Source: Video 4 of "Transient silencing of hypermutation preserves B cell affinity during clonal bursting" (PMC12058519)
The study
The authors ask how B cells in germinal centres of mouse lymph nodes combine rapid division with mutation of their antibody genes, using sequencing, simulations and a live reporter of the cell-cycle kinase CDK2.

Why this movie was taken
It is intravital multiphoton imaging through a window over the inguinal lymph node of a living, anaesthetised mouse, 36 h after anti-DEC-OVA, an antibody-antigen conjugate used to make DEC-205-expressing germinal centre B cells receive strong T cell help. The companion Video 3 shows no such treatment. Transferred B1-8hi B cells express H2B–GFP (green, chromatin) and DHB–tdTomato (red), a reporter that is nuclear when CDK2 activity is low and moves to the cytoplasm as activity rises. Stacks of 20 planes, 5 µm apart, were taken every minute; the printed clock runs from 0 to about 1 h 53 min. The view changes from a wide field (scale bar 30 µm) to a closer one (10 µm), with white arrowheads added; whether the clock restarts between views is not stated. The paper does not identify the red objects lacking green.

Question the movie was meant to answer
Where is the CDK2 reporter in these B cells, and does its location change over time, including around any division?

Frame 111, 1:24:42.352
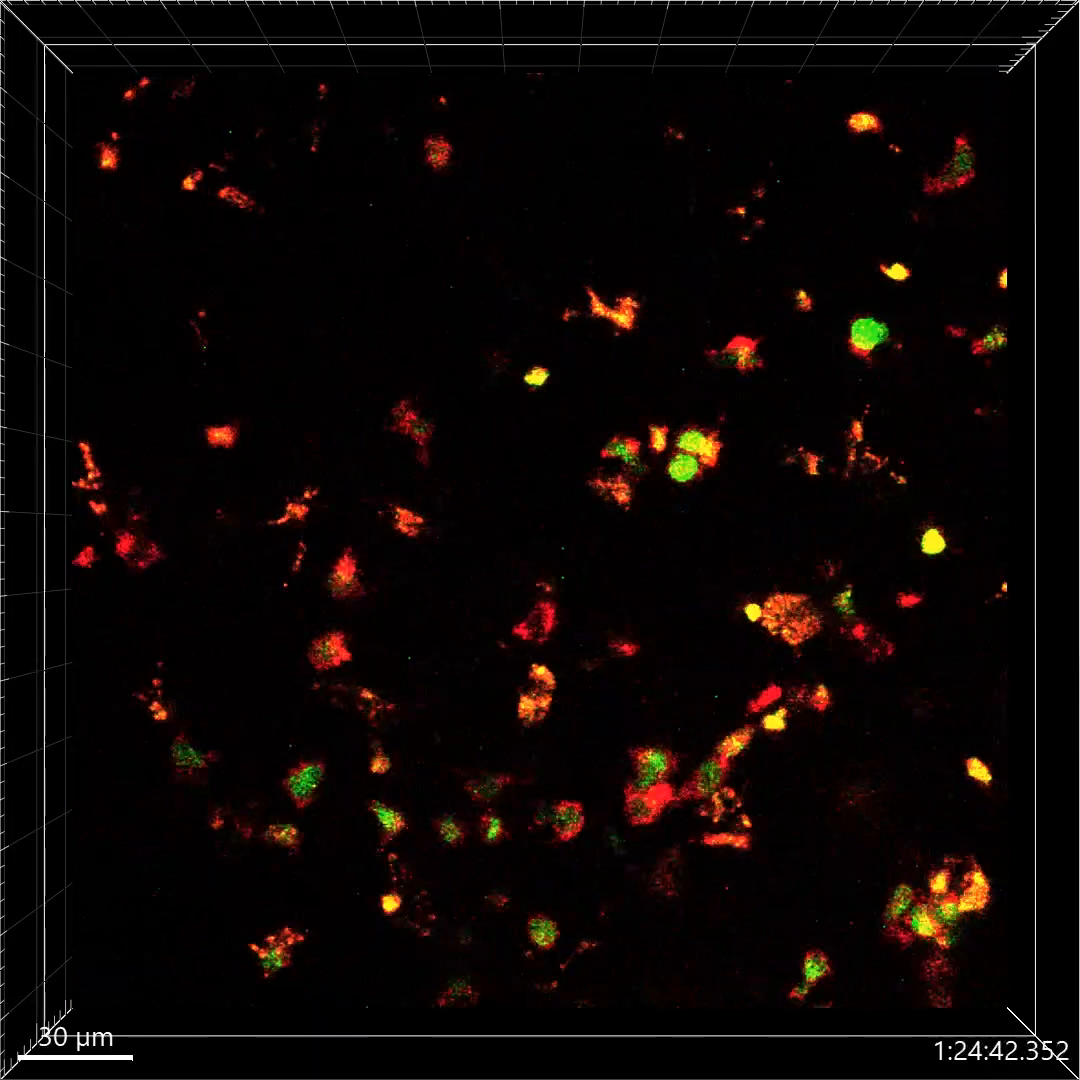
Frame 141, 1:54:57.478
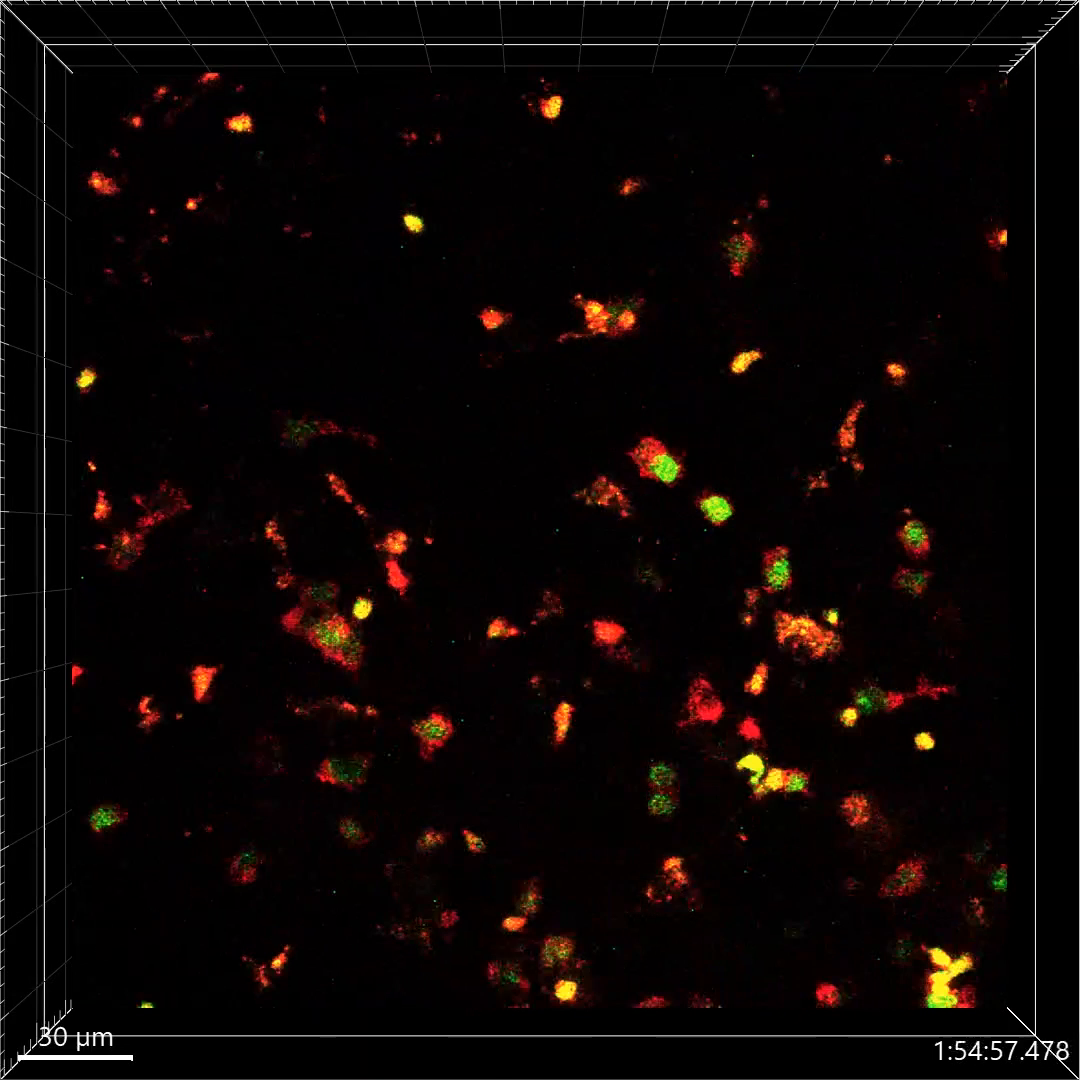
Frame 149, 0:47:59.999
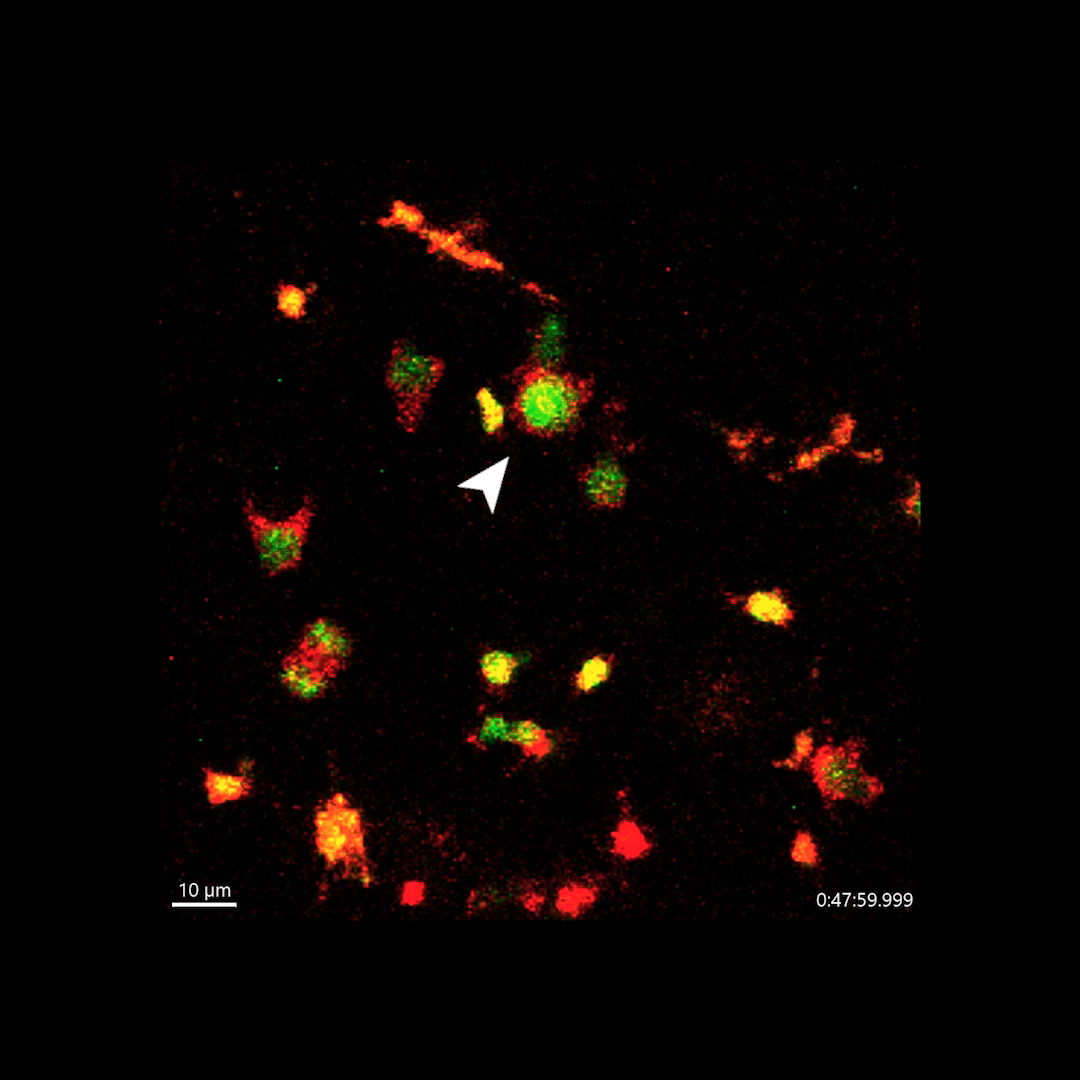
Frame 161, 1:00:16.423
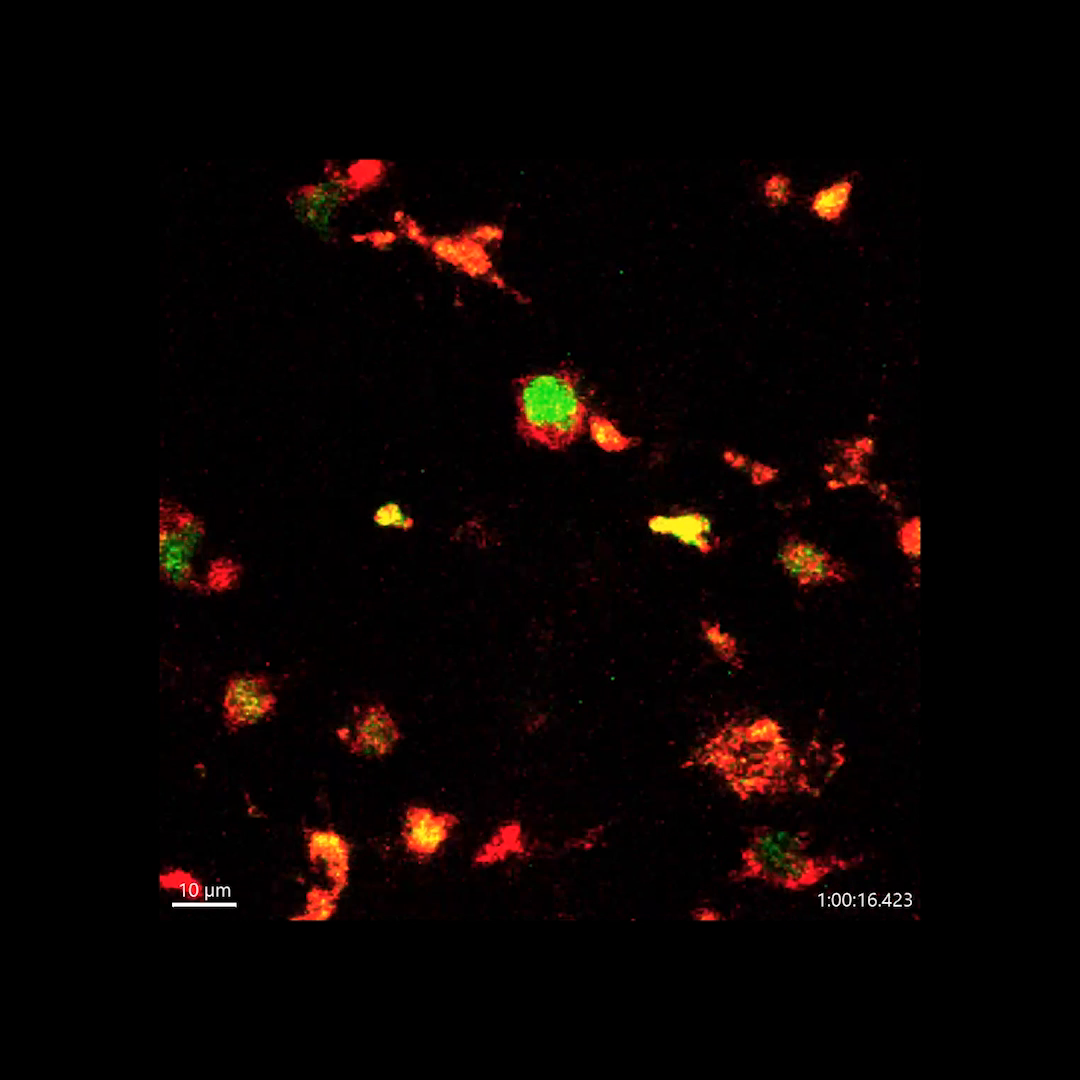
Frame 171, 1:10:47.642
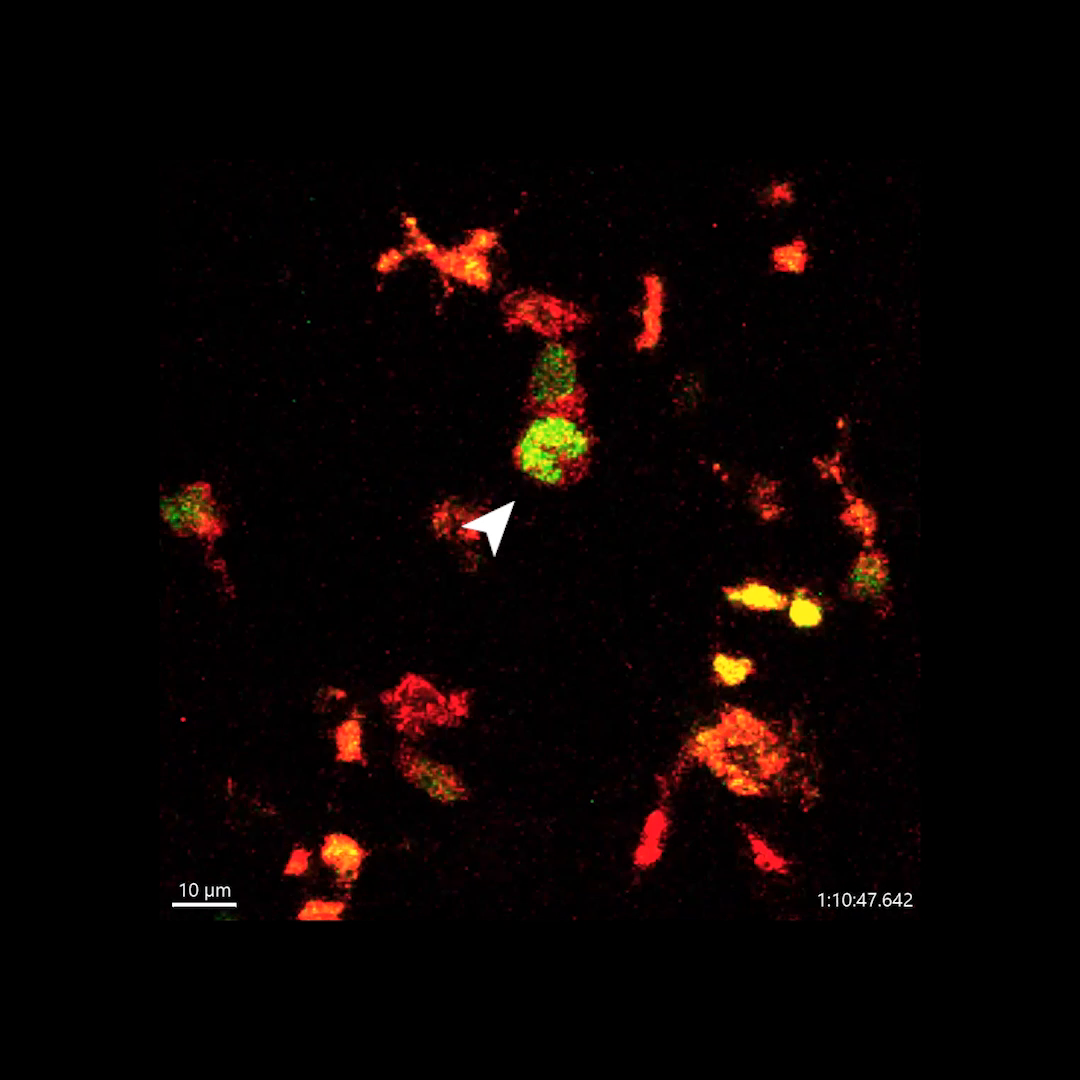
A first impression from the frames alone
A beaded strand appears to link the granular cell to a tdTomato-only rod. At 1:09–1:11 a thin tdTomato trail, broken into beads at 1:09, runs between the granular cell's margin and a rod-shaped body with no H2B–GFP. A similar trail is visible in the wide view at 1:10, although both views come from the same data. By 1:15 a rod lies nearby with no clear strand. The strand could be a crawling cell's trailing tail or membrane left behind. It could also be a phagocyte process that holds or nibbles the rod. The notes cover contacts by compact bodies at this cell but not this strand.

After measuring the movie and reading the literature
A brief strand beside a macrophage-like cell, once
At one of eight successive time points a thin red strand spans the gap between a crawling red cell and a nearly still, granular, macrophage-like cell; its outer part has the crawling cell's colour, so it is most simply that cell's own extension, but whether the two cells touch cannot be told from flattened images.

First, what could not be tested. The supplied movie is a projection of planes 5 um apart, so contact in depth is unknown, and no marker identifies the granular cell or the red-only rod. 'Macrophage-like' is an inference from its size, granularity and near immobility.

The strand is real signal, but it is one event: unbroken at 1 of 8 distinct time points. The wide and close views are renderings of the same recording, so they are not independent. At clock 1:09 two beads lead from the rod towards the granular cell, yet the stretch beside the cell is as dark as background. At 1:10:35 an unbroken strand crosses a 10.7-um gap, far above background; 1 of 16,509 random lines did as well. By 1:12:36 it is gone.

Colour suggests whose strand it is, less cleanly than I first reported. The outer one to two fifths match the rod. The ratio then rises gradually towards the granular cell's, but the last two fifths lie within 0.8 um of that cell's bright core and may simply be the cell. The middle fifth is intermediate, and stays so after subtracting the cell's halo. A rod extension meeting a short projection fits best, but a rod extension alone is a serious rival. The granular cell has a left corner in 14 of 19 time points, yet it points along the strand's direction in only 4 of 19.

Thin extensions are ordinary for these reporter cells. They appear in untreated Video 3 and on cultured B cells in Video 1. No strand to a granular cell was seen in 3 other movies, by eye on sampled frames.

One measurement leans towards an interaction. After the span the rod stays within about 5 um for some eight minutes. Only 4 of 76 overlapping chains of red-only bodies were as confined, this rod among them. Nearest-neighbour linking can misassign cells, so this is weak. The rod then moves off. Its area is 26-37 um2 while lingering and 22-23 afterwards, but it was already 22 at 1:09, so loss is not shown; saturation could hide small losses.

The source paper's relevant text, Fig. 3, Extended Data Figs 6 and 7 and supplements do not report it. The nearest opened paper, PMC7614509, already shows stationary germinal centre macrophages capturing fragments with mobile processes. What remains is one possible touch without capture, cause and cell identities untested.

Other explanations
A) A macrophage process holds or probes the rod (about 15%). For: rod lingers; such processes are known (PMC7614509). Against: outer strand is rod-coloured; at 1:09 beads start at the rod and stop short. A process that had taken up tdTomato would evade the colour test.
B) Overlap at different depths (about 15%). For: projection, crowded field, one time point. Against: end-to-end alignment with the cell edge. Not excluded.
C) One extension of the rod alone, or membrane it left, touching the cell with no process involved (about 22%). For: rod colour outside the cell margin; intermediate colour could be mixing; corner rarely at the strand's angle. Against: intermediate third fifth survives halo subtraction in both renderings, which are one data set.
D) Noise or display artefact (about 3%). Against: far above background, 1 of 16,509 random lines.

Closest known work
Nearest opened: PMC7614509 (Grootveld et al. 2023). Same: intravital germinal centre imaging; stationary tingible body macrophages with motile, anchored processes that capture B-cell fragments (Fig. 2J, Video S5). Differs: macrophages are labelled and fragments captured there; here no label, one event, and the rod moves off. Left as new: at most one unlabelled example of a possible touch without capture.
PMC12058519 (source, opened): does not discuss it.
PMC8528402 (abstract only): T-B entanglement, a different pair. PMC3365896 (abstract only): lymphocytes acquiring macrophage blebs, a different site.

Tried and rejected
The earlier reading of a clean half-and-half colour step is withdrawn after the distance and halo control. The first bridge finder missed the known strand and was discarded; a second run returned nothing. The third found it, with 40 candidates in 30 frames, but most of the 12 pictured were neighbouring cells, so no frequency is given. Wide-view 'confirmation' rejected: same data. A link at 1:09 rejected. Nibbling: not supported, but not excluded because of clipping.

